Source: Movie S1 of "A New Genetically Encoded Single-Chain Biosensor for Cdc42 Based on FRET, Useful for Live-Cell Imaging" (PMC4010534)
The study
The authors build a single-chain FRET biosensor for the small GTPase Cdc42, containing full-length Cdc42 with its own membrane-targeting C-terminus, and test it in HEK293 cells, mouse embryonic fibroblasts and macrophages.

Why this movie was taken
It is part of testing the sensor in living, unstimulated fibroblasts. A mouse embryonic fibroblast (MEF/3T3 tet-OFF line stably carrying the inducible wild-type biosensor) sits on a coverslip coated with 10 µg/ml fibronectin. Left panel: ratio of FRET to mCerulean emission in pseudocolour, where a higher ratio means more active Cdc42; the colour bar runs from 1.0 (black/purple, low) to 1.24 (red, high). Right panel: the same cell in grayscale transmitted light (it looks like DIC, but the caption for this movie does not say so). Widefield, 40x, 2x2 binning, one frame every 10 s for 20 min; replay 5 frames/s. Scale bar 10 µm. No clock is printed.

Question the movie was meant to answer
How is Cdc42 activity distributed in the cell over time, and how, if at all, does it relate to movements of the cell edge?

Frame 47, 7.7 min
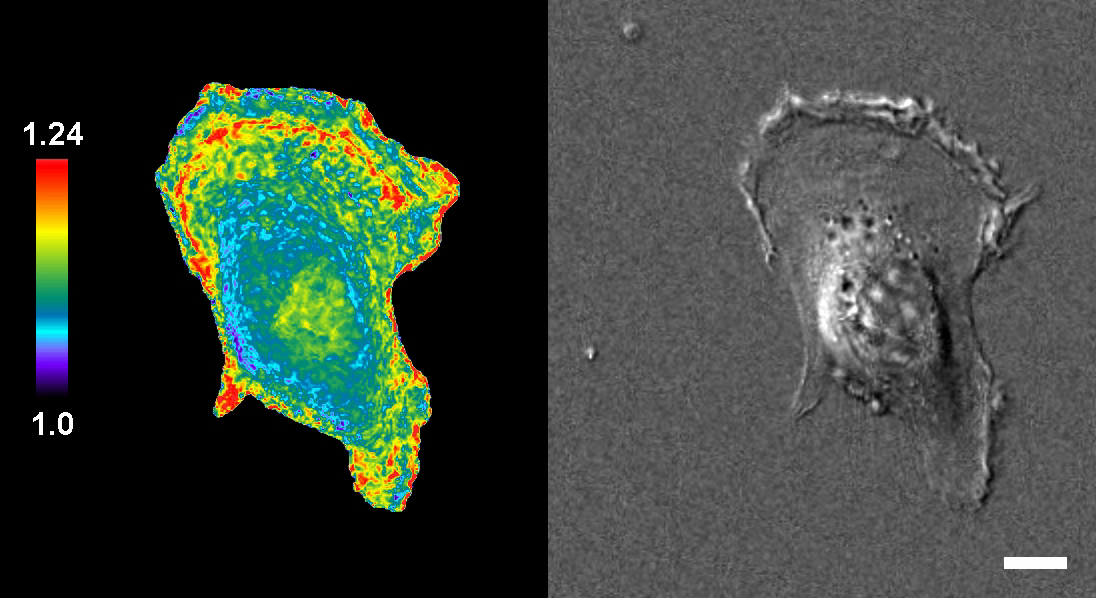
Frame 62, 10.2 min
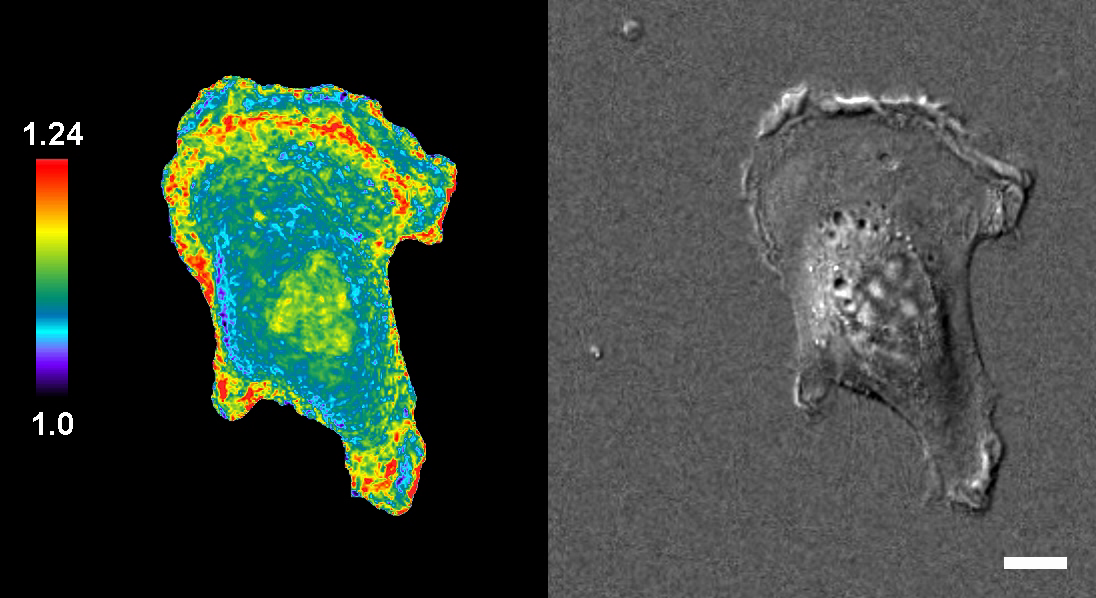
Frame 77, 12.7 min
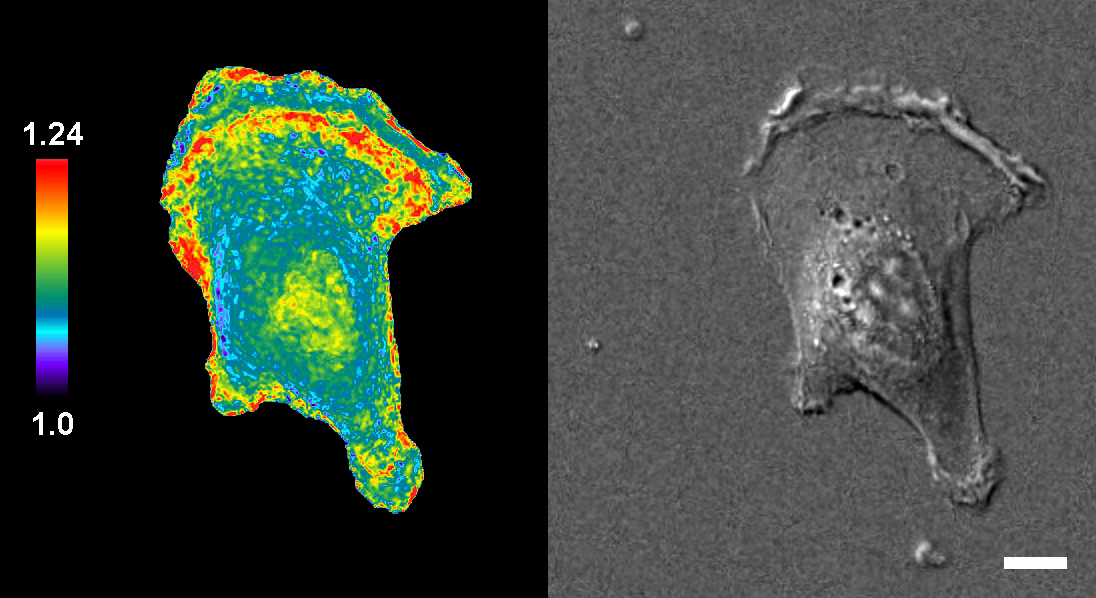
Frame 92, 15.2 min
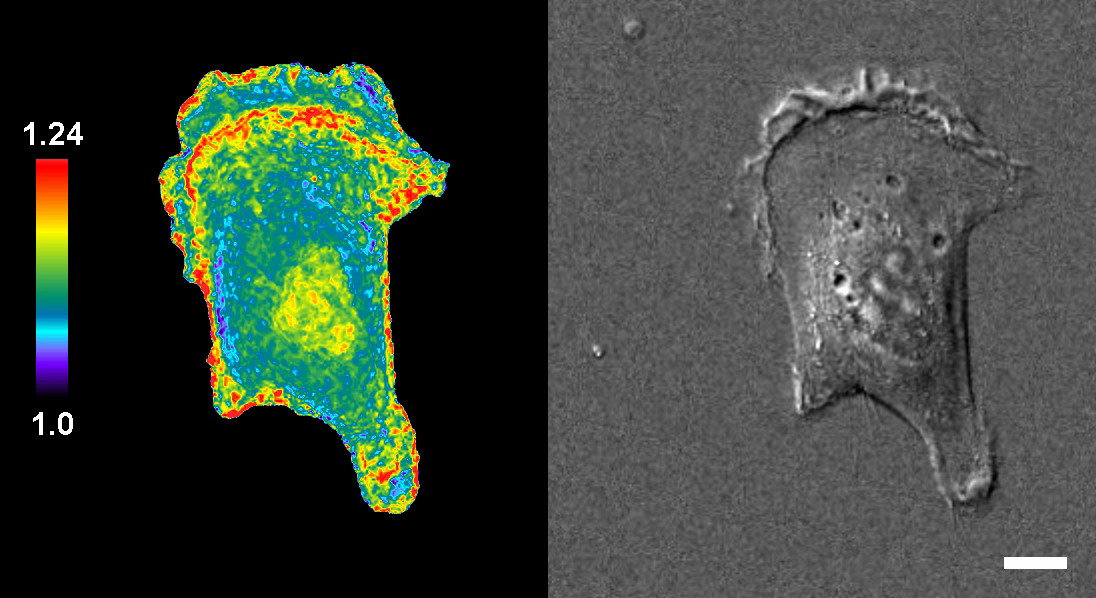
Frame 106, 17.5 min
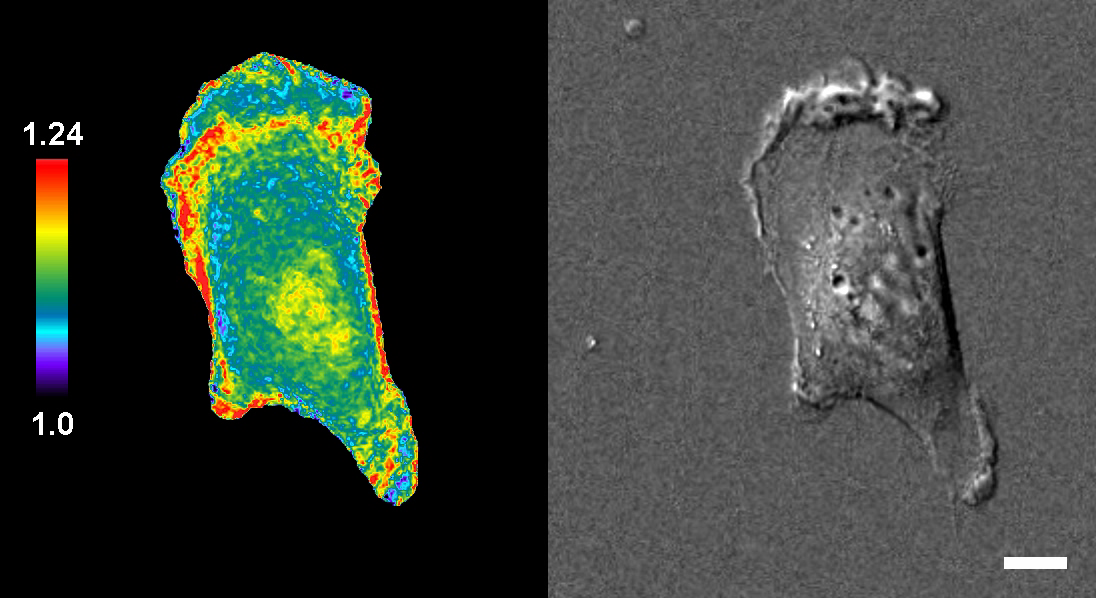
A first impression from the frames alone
Edge architecture, more than edge direction, seems to set where active Cdc42 sits: an inner band behind ruffled edges and an active rim on smooth ones. Seen: wherever transmitted light shows folded ruffles (front from 7.7 min, opposite flank after 14 min, spur at 20.0 min), the high ratio forms a band at the fold base with a low or patchy rim. Smooth edges (concave flanks, flat lobe rim, front sheet during its 10.2-11.3 min advance) are high out to the rim, whether advancing, still or retracting. Inference: lifting or folding may separate the rim from adhesion-linked GEF input, or GAP activity may rise in folds. This could explain the weak correlation with edge velocity. Rival: folds change thickness and focus, and the two emission images may mismatch there.

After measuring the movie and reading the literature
Cdc42 sensor signal dips under folded cell edges
In one crawling mouse fibroblast, and more weakly in two further movies, the Cdc42 sensor reading is lower where the cell edge is folded into ruffles and, in the first cell, peaks near the base of the fold; whether folds really hold less active Cdc42 or only look that way under the microscope is untested.

The deciding tests for cause (inert sensor, volume marker, raw intensities, optical sections) are not available, so the mechanism is untested. What follows is a spatial pattern, strongest in one cell.

A fibroblast's edge can lie flat or fold up into ruffles. The first reader proposed that this, more than direction of movement, sets where active Cdc42 sits. I scored ruffling from transmitted light and measured the ratio inward from the edge in every frame.

The ratio is lower where relief is higher in 3 of 3 movies, one cell each, fading to nothing in the last third of S2. In S1 the ratio 2-4 µm inside falls from 1.146 on the smoothest edges to 1.101 on the most ruffled, while that at 6-9 µm rises from 1.135 to about 1.15. The folded front shows a small rim peak, a trough under the fold and a band near its base. After frame 46, fold-base depth predicts band depth (rho 0.72, median offset zero, IQR about ±0.9 µm). Relief, not velocity, goes with the trough (betas -0.53 and -0.04).

Several results go against the first account or limit it. Before frame 47 the band barely tracks the fold (rho 0.17), frame-to-frame changes are uncorrelated (rho 0.10), and narrow folds do not carry the band with them. Time-shifted controls at the front reach about -0.2, so part of the correlation is a fixed pattern. The rim is not set by ruffling; it follows velocity (beta 0.22), and the most ruffled edges are slightly brightest at the rim. Smooth edges are few. The supposed smooth front at 10.2-11.3 min is ruffled, with trough and band. One ridge in S2 looks red, and the spur at 20 min shows no inner band.

The fold-base ratio (1.156) matches the rim of smooth edges (1.157) and declines inward. My inference is one ordinary gradient over the flat lamella with a low-reading fold outside it. The fold may read low because Cdc42 is less active there, or because widefield pixels collect extra thickness and out-of-focus light. Fig S5, in a macrophage, shows edge ratio changing with focus; the Fig 2 legend warns of projected layers; published background errors of about 5% equal the contrast here. Simultaneous cameras exclude motion between channels, not focus or background mismatch.

The paper shows the band in Fig 2B without describing it and analyses distance without separating ruffled edges. I found no printed report that does, in a limited search with one predecessor unread. The practical value is a caution for edge-distance analyses of such sensors.

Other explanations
1. Real lower Cdc42 activity in lifted folds (loss of adhesion-linked GEF input, or GAP enrichment), about 20%. Seen for: relief-ratio anticorrelation in 3 of 3 movies. Against: fades late in S2; equally predicted by optics. No adhesion, GEF, GAP or inert-sensor data: untested.
2. Activity zone fixed to the adherent lamella, the ruffle only shifting the apparent edge, about 15%. For: fold base 1.156 matches smooth rim 1.157. Against: does not explain the low fold; no frame-to-frame co-movement (rho 0.10); adherence not imaged.
3. Camera misregistration as main cause, about 5%. Against: rim exceeds interior in 7 of 8 orientations and the band lies up to 7-9 µm inside. For: a residual asymmetry (0.042 right vs 0.015 left, -0.005 in one octant). Focus or magnification mismatch between cameras was not tested.
4. Edge velocity: not supported for the trough (beta -0.04), supported for the rim (beta 0.22).

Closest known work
Nearest: PMC4010534 (source, opened). Same cell and sensor; shows the band in Fig 2B and edge coupling peaking at 0.9-1.8 µm. Left as new: sorting edge profiles by ruffle relief, and the trough under folds, in one cell.
PMC8418531 (opened, passages and results): background and noise make false ratio gradients at thin edges, and an edge bias in a Cdc42 sensor. Same artefact class; concerns the outermost pixels, and I found no treatment of folds.
PMC4766498 (opened, passages found by keyword): Cdc42, Rac1, RhoA in fibroblast protrusion and retraction; those passages do not compare folded with flat edges.
PMC10297213 (opened, passages): models Rac1/Cdc42 'ruffling' and explicitly leaves out membrane folds that detach.
PMC2885353 (tried as Machacek 2009; not in the open collection, not read).
PMC10881163 (abstract opening only): Cdc42 in keratinocyte trailing edge.

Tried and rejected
Whole-perimeter pooling gave weak correlations (rho 0.16); the lamella was then selected, a choice made after seeing the data. Frame-to-frame co-movement was not found (rho 0.10), nor a tight link before frame 47 (rho 0.17). Velocity as cause of the trough: not supported. Misregistration as main cause: unlikely. Repeated frames: none found; mean ratio 1.116-1.127 after the authors' bleach correction; 1-3% of pixels at the red end, so saturation does not make the band. Raw intensity, camera focus mismatch and thickness could not be tested.

